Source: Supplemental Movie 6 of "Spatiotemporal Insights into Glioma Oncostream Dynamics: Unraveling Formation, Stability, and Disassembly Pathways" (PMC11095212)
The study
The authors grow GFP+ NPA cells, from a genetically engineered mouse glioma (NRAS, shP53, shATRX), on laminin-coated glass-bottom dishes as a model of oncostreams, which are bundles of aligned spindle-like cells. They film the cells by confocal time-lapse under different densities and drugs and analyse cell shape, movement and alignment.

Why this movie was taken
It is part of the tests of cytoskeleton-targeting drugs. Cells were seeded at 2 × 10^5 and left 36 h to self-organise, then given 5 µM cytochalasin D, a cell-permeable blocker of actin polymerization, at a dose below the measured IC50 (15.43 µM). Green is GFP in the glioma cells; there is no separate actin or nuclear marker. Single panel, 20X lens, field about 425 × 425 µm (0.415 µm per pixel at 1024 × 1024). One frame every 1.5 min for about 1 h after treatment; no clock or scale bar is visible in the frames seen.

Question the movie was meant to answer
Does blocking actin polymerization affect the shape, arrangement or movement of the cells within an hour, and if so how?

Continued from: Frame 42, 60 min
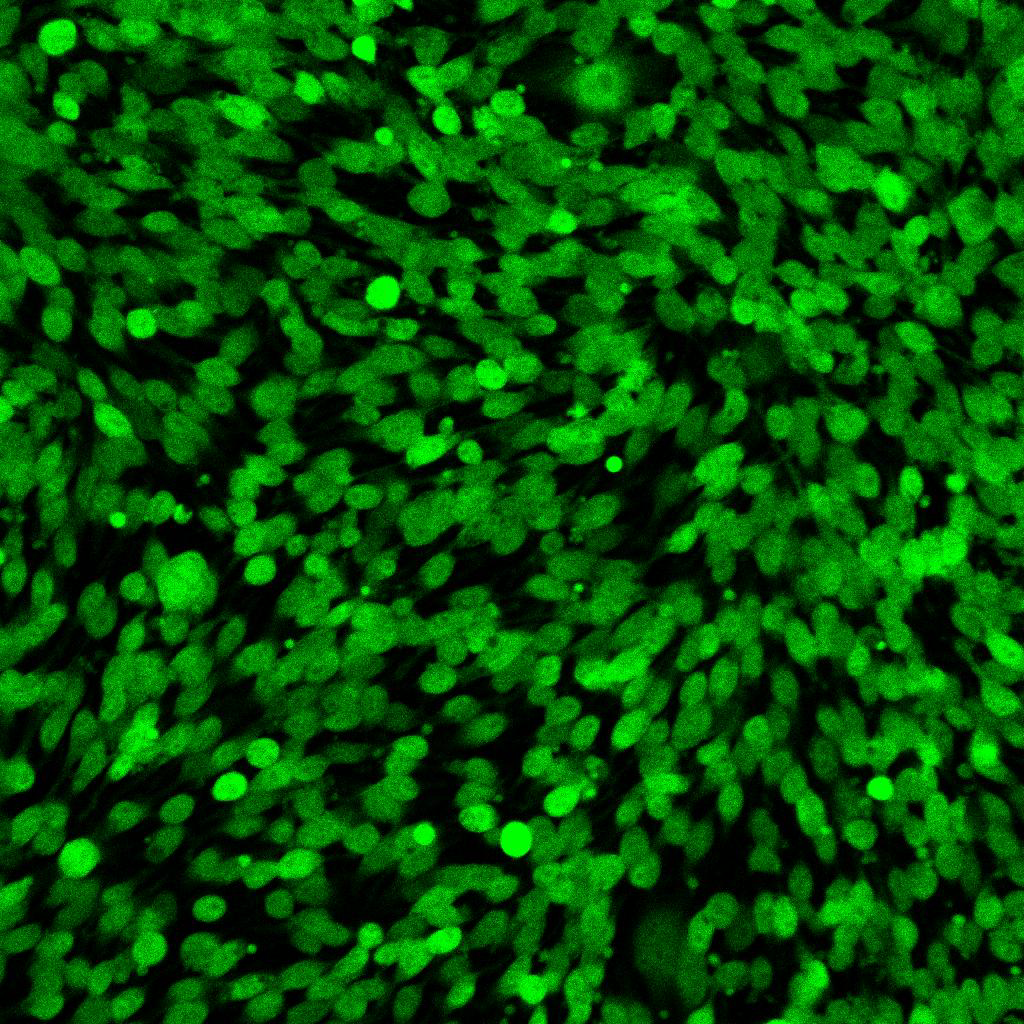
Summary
These glioma cells form a crowded sheet of aligned bundles. In cells generally, actin polymerization extends and renews the edges, actomyosin tension pulls inward, and adhesions to laminin resist that pull. Cytochalasin D shifts this balance toward retraction. At 0 min most cells were spindles separated by narrow slits. By 9–18 min many had shortened into ovals or beans, small knobs had appeared at cell edges, and gaps had opened throughout the sheet. A bright spindle in the upper left shortened from about 35 to 28 µm by 9 min, drawing in both ends, then to about 19 µm by 18 min through its lower-right end, and was nearly circular by 35 min. Space between cells grew from about 13% of the field at 0 min to 22% at 26 min, then more slowly to 28% at 60 min, so the response slowed without a true plateau. Between 51 and 53 min one bright round cell vanished from the bottom edge, probably by detaching. Many ovals kept the bundle axis, so orientation outlasted the spindle shape.

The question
The movie largely answers this for shape: spindles at 0 min are mostly short ovals by 18 min, and rounder, more separate bodies by 35–60 min. Arrangement changes in part: neighbours lose contact and local alignment becomes more than a third less sharp, but the upper-left, lower-left and fan bundles keep their mean axes to within a few degrees and their cell order. Movement is less certain. Recognisable cells stay almost in place from 18 to 60 min, and the small shifts fit one-sided retraction. In the paper's untreated Movie 8, a similar sheet keeps its spindles, alignment and 10–14% open space, and over about 35 min it rearranges more than this sheet did after 26 min. That supports an effect of treatment and reduced movement. It was not filmed side by side or at the same frame rate, so handling or frequent illumination is not excluded, and a focus change may exaggerate some gaps.

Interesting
1. The paper's p-nitro blebbistatin film (Movie 7) shows much the same rounding, gap opening and loss of sharp alignment within its hour. If myosin II was blocked there, residual myosin pull may not be what rounds these cells; losing actomyosin support for the spindle, passive recoil, or a shared imaging stress could explain both. Confidence is high for the likeness and low for the cause. Film vehicle controls at the same frame rate, and combine the two drugs.

2. Broad, flat cells, such as the one in the upper clearing, still have a dim spread margin at 60 min while spindles round up, and faint thin strands seem to cross some gaps along bundle axes. Stronger adhesion could hold the flat cells, and microtubule-supported tails or retraction fibres could anchor alignment. Confidence is moderate for the difference and low for the strands and causes. Image paxillin, membrane and tubulin, and add low-dose nocodazole.

3. Some side lobes are reabsorbed, including the bright round cell's by 15–16 min. Contractile cortex may survive, but pressure equalisation could do the same, and being below the IC50 does not imply partial actin loss: in A549 cells, 3–10 µM for 2 h shrank the lamella completely (PMC12386929). Confidence is moderate for reabsorption and low for the mechanism. Image LifeAct with a membrane marker, then wash out cytochalasin D to test reversibility.

